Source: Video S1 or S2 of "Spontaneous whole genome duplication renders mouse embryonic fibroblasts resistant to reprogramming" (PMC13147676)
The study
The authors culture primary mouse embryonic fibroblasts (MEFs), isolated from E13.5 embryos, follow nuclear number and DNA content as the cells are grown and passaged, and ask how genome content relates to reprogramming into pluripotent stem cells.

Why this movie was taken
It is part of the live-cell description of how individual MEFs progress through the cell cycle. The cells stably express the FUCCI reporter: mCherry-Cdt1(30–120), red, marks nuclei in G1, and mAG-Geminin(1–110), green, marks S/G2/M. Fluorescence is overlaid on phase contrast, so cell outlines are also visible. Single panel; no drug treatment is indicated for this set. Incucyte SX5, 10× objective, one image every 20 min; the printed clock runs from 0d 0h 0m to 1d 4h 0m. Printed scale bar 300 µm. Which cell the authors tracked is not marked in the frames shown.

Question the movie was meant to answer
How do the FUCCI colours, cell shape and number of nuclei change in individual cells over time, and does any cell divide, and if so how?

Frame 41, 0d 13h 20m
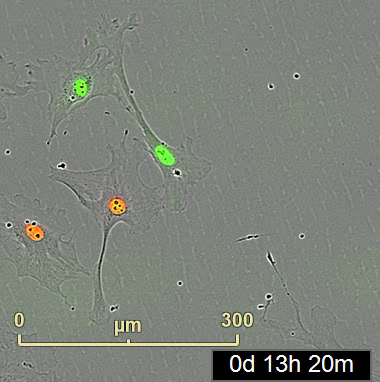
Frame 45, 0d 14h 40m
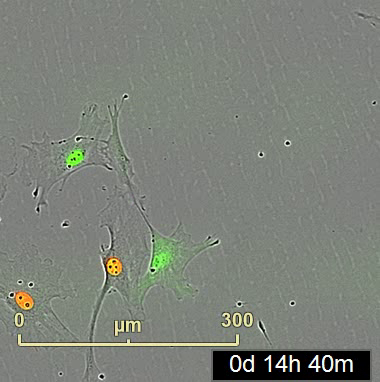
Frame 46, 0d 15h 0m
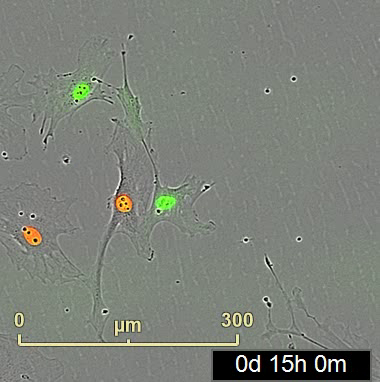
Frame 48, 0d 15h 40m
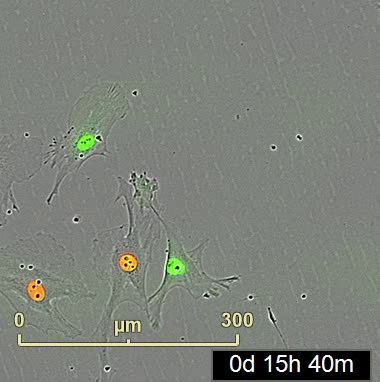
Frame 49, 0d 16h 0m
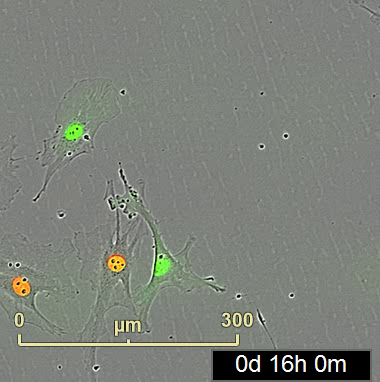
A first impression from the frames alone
Geminin floods the cytoplasm and returns to the nucleus within 20 min intervals in a stretched S/G2 cell. Frames: the nucleus is sharp at 14h20, Geminin fills the flat, angular cell at 14h40, and it is back in one sharp nucleus at 15h. The cell never rounds and stays tethered by a thin stalk after its nucleus has advanced. Inference: transient nuclear envelope rupture and repair under strain. Alternatives are a brief abortive mitotic entry or changed reporter import. This same cell later fails cytokinesis, so its mechanics or genome may already have been compromised; that link is speculative.

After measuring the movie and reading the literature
Nuclear marker briefly leaks out, then returns
In one flat, crawling mouse fibroblast a nuclear marker spills into the whole cell in a single 20-minute snapshot and is back in the nucleus in the next, which looks like a brief tear in the nuclear wall, though a tear was not directly shown; two other cells in the study's movies show the same clear change.

First, what is missing. No independent nuclear reporter, rupture-site marker, chromatin marker or faster imaging exists in these files, so a torn envelope is inferred, not shown. Fig. 3A, which covers one of the repeat movies, was not opened.

The observation is real. At 14h20 the S/G2/M marker fills one sharp nucleus; at 14h40 the nucleus has dimmed (109 to 76), its edge has blurred (33 to 19) and green follows the cell outline; at 15h00 it is nuclear again (114, edge 30). Nuclear level and sharpness fall nearly four robust deviations below this cell's record; the cytoplasmic ring stands out only against neighbouring frames, being z +1.3 over the whole record. Two other nuclei in the same image stay sharp, and other frames with the same crop jump look normal. In phase the cell is flat, with nucleolus-like spots and a less distinct nuclear outline.

Clear one-frame events occur in 3 of 8 green cells that I could follow for hours, one each, in 3 of 5 movies: this one, Additional file 5 frame 38 and Additional file 11 frame 21. Three cells show none and two have long-lasting cytoplasmic marker, which is ambiguous. In Additional file 5 the evidence is mixed: edge and ring change, but nuclear level does not under a tight mask, and frames 42 and 48 are only candidates.

Brief rupture and repair of the interphase envelope fits best, about 65%. A false start into mitosis is less likely, because the nucleus is restored three hours before true rounding and nucleolus-like spots persist, although the dispersal at 17h00-17h20, just before rounding, looks much the same. A change in import or export cannot be excluded with one reporter. Strain as the cause and a link to the later cytokinesis failure were not tested; the latter rests on one cell.

I did not find it in the parts of the paper I read. Fig. 1E appears to use this cell but skips from 7h20 to the rounded stage, and the text search and supplement text hold nothing on nuclear rupture. The nearest opened paper, PMC7529418, describes spontaneous, repeated leak and return in lamin-deficient MEFs; PMC4962089 gives recovery within about 30 min for its fast class in Lmna-knockout MEFs. What remains new is small: three events in primary MEFs with no reported lamin defect, seen through a cell-cycle reporter, in movies selected for genome doubling. It is a new case of a known kind. A practical caution follows: cytoplasmic Geminin in one still frame does not by itself mean mitosis.

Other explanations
1. False start into mitosis, about 12%. For: frames 52-53, just before rounding, look alike, and the nuclear outline is less distinct in frame 45. Against: nucleolus-like spots remain, no rounding, full return in 20 min about 3 h before rounding; Additional file 5 frame 38 keeps a visible nucleus. No chromatin marker to settle it.
2. Changed import, export or local degradation without rupture, about 14%. For: a single reporter, and cytoplasmic Geminin lasting hours in Additional file 4; nuclear level not reduced in Additional file 5 under the tight mask. Against: abrupt one-frame onset and full return in the main cell.
3. Local focus or encoding artefact, about 9%. For: compressed overlay with chroma blocks, crop jump at frame 45 (and at Additional file 5 frame 48). Against: sharp neighbours, normal nuclei in other jump frames, and Additional file 5 frame 38 and Additional file 11 frame 21 have no such jump.
4. Overlap with a second green cell: rejected, none nearby.

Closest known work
Nearest: PMC7529418 (opened at passages). Review of nuclear membrane ruptures in lamin deficiency: NLS-GFP leaks and returns in flat MEFs lacking all lamins, spontaneously, 23 of 151 cells in 50 h, usually repeated; raised by stretching, lowered by cytochalasin D. It includes wild-type MEFs as controls (I did not retrieve their number) and cites about 8% of osteosarcoma cells. Same: spontaneous leak and return in MEFs. Different: lamin loss, NLS-GFP, no cell-cycle or ploidy readout.
PMC4962089 (opened at passages): Lmna-knockout MEFs, about two ruptures per nucleus in 15 h, a fast recovery class of 30 min or less; cells go on dividing.
PMC9617480 (opened at passages): laser-induced rupture in MEFs; states that lamin loss raises spontaneous rupture.
PMC5527285 and PMC7812317: abstracts only.
Left as new: three clear Geminin-reporter events in primary MEFs with no reported lamin defect. Seven searches found no such report with FUCCI, nor rupture before spontaneous genome doubling; abstract-level searches cannot exclude one.

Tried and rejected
Whole-field defocus or exposure (neighbours sharp). Crop jump alone (frames 37, 40, 48, 49 normal). Conservation of total green (fails, not measurable). Main frame 49: greener cytoplasm but full nucleus, not counted. Main frames 52-53: not counted, rounding follows. Main frame 27: below threshold. Additional file 5 frames 28-34, including sharpness z -4.4 at 31: lies in a bright green background patch, not counted. Additional file 5 frames 42 and 48: ring only, demoted from clear to candidate. Additional file 12 frames 31-38: bright, gradual, not counted. Orange control track: frames 5-10 and 12 are low (z -3.6 to -6.4); I did not check which nucleus was measured, so no claim is made about G1 cells.
The 8 green cells: main 2 (one event), Additional file 4 one (ambiguous), file 5 one (event), file 11 one (event), file 12 three (two none, one ambiguous). Cells at the edge or green only briefly were not counted.

